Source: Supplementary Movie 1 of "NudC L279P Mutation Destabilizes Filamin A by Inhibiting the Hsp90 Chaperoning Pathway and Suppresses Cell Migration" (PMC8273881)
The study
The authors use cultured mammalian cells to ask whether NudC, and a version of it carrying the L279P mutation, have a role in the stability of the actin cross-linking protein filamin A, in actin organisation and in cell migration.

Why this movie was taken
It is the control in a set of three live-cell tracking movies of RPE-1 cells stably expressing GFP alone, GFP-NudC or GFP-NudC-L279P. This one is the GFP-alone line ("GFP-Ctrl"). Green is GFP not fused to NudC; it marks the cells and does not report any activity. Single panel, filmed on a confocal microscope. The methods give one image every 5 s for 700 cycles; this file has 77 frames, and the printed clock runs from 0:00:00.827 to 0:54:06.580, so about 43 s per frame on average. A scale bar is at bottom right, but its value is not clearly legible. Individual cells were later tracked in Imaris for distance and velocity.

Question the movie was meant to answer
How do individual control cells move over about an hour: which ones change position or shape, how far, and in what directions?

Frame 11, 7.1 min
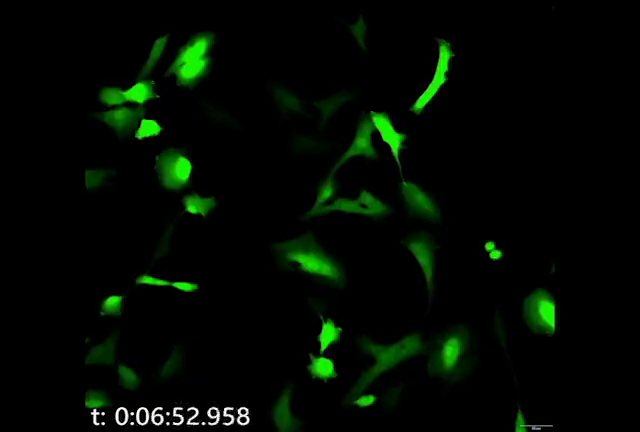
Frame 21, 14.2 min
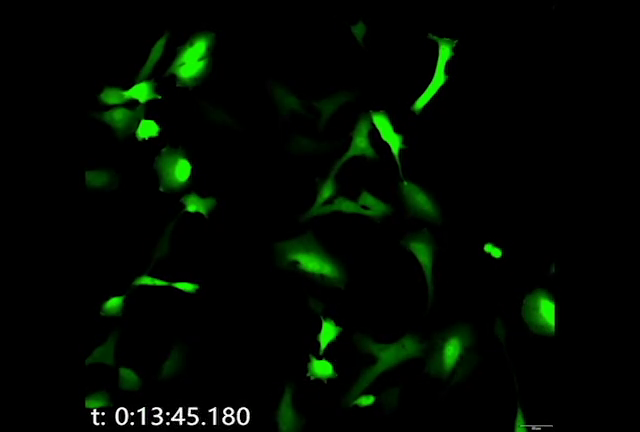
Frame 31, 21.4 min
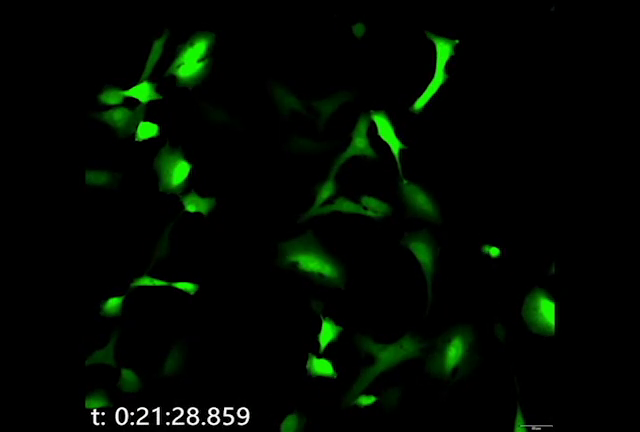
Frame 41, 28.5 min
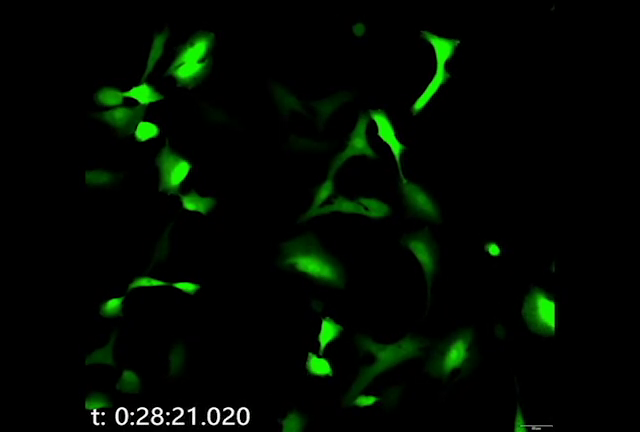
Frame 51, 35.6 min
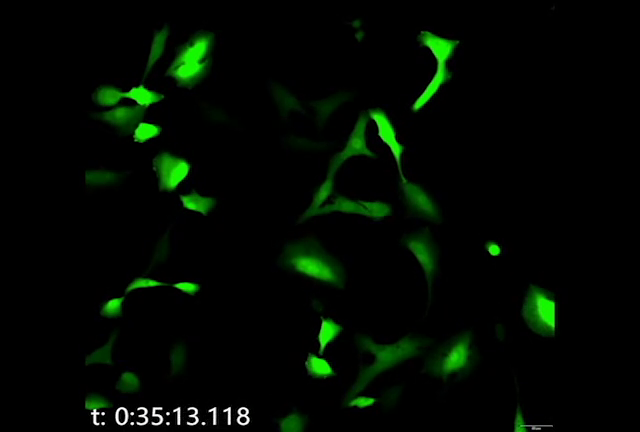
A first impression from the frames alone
One smooth elongated body resolves into two parts at an angle to each other, without mitotic rounding. In the frames, the body starts as one smooth, evenly bright rod. One end fans out from about 7 to 10 min, the far tip pulls in around 36 to 44 min, a neck thins, and by 54 min two parts of matched brightness meet at a narrow contact. The upper part lies crosswise to the lower one. Inference: these could be two aligned sisters repolarising away from a shared junction, late sisters before abscission, or one multinucleate cell pulling itself apart by traction (cytofission). The last would be unusual and would produce two cells without mitosis. Tracked as a single object, it would also give false migration distances.

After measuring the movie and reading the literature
Bright rod is probably two touching cells
One bright rod that seems to split in two in a control movie is more likely two neighbouring cells coming apart than one cell dividing without mitosis, but the movie has no nuclear or membrane marker that could prove it.

This is one object in one control movie, and the test that would settle it, counting nuclei or finding a membrane between its halves, cannot be run. The cells carry only GFP, and the object is clipped on display.

The change the first reader described is largely there. A smooth bright rod fans out at its upper end from about frame 11, pulls in its lower tip between frames 51 and 65, and by frame 77 consists of two bodies at an angle with a narrow contact. No cell rounds up. Drift, focus and splicing do not explain it. Two details were wrong or unmeasurable: the neck dims from about 240 to 175 grey levels but stays 8 to 11 pixels wide, and the matched brightness is a product of clipping.

The best explanation is two separate cells lying end to end and starting to part, at about 65%. A dark slit enters from one side at frame 70, at the top of the neck, while the neck below it broadens and refills. The ends of the object come closer, from 93 to 77 pixels, as the neck dims. That is not what a published simulation of a cell tearing itself apart by crawling predicts, though the simulation concerns an amoeba. In Movie 3 one similar rod contains two nuclei with a slit between them, so a rod can hide two nuclei.

Several results went against me. I first took a brightness step near the later slit as a sign of an older junction. An ordinary body-to-tail transition elsewhere in the same movie has a larger step, 29 to 35 grey levels per pixel against 12 to 24, so that argument is withdrawn. Refilling of the neck also fits one continuous cell. The Movie 3 rod never separates and its slit fades. My automatic search for further slits missed the known one and did not reach the other movies. The full event was therefore seen in 0 of 2 other movies, without a valid measurement of absence.

One tethered pair in the same movie snaps with recoil, which this object does not. A lingering division bridge (12%), cytofission (13%) and a single cell with a tear (8%) all remain open. That the two cells are sisters is untested.

The paper does not mention the event; Fig. 2F-H pools its tracks. Cells parting after contact are well described. What remains is an ordinary, unproven example and a caution about tracking touching cells.

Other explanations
(a) Late sisters still joined by an intercellular bridge: about 12%. For: end-to-end alignment. Against: neck 8-11 px wide, near the rod's own width, and no midbody-like spot. One tethered pair in the same movie thins to a thread and snaps at frames 56-57 with recoil (1 example); this object does not. 
(b) One bi- or multinucleate cell in traction-driven cytofission: about 13%. For: two parts, no mitosis, no boundary seen before frame 70, and continuous cytoplasm would explain refilling. Against: the ends approach as the neck dims, whereas a Dictyostelium simulation of cytofission gives pole separation and long thin shapes (another organism, so weak). 
(c) One cell bending with a hole or tear at its waist and no division: about 8%. For: a bridge remains at frame 77 and the brightness step resembles an ordinary body-to-tail step. 
(d) Focus, drift or splicing: about 2%; no sign of them. Clipping is real and helps make the rod look uniform.

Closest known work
Nearest opened: PMC3773336 (passages), contact inhibition of locomotion in Xenopus neural crest cells: touching cells collapse contact-side protrusions, protrude away and separate. Same: spreading away from a contact, then parting. Differs: a fresh collision is seen and cells are labelled as two; here only the upper body protrudes away, and the lower mainly retracts towards the contact. Left as new if two cells: nothing beyond one unproven RPE-1 example. 
PMC5702049 (passages): sisters separating after cytokinesis in intestinal organoids; there the mitosis was seen and a neighbour inserts. 
PMC3343096 (passages): simulated traction-mediated cytofission in Dictyostelium; here the ends approach instead. 
PMC2669054 (search listing only): acytokinetic division of multinucleate sarcoma cells. 
PMC2858025 (search listing only): errors of manual tracking in migration assays. 
From memory, not found by search: a 2013 report of interphase cytofission in RPE-1 cells; a lead only.

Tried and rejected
Brightness step as an early boundary: rejected, an ordinary body-to-tail step is larger (29-35 against 12-24 per px). Slit screen across movies: failed its positive control and crashed. Nuclear count in the rod: impossible, GFP alone and clipped. Brightness match of the two parts: clipped. Neck width as a fission measure: flat at 8-11 px. Number of parts by threshold: depends on threshold. Tracking error: the whole-object centroid moves about 20 px upwards (79.9 to 60.0), but the scale bar is illegible and Imaris tracks carry no identities, so a false distance is possible, not shown. RPE-1 cytofission searches: nothing on point.

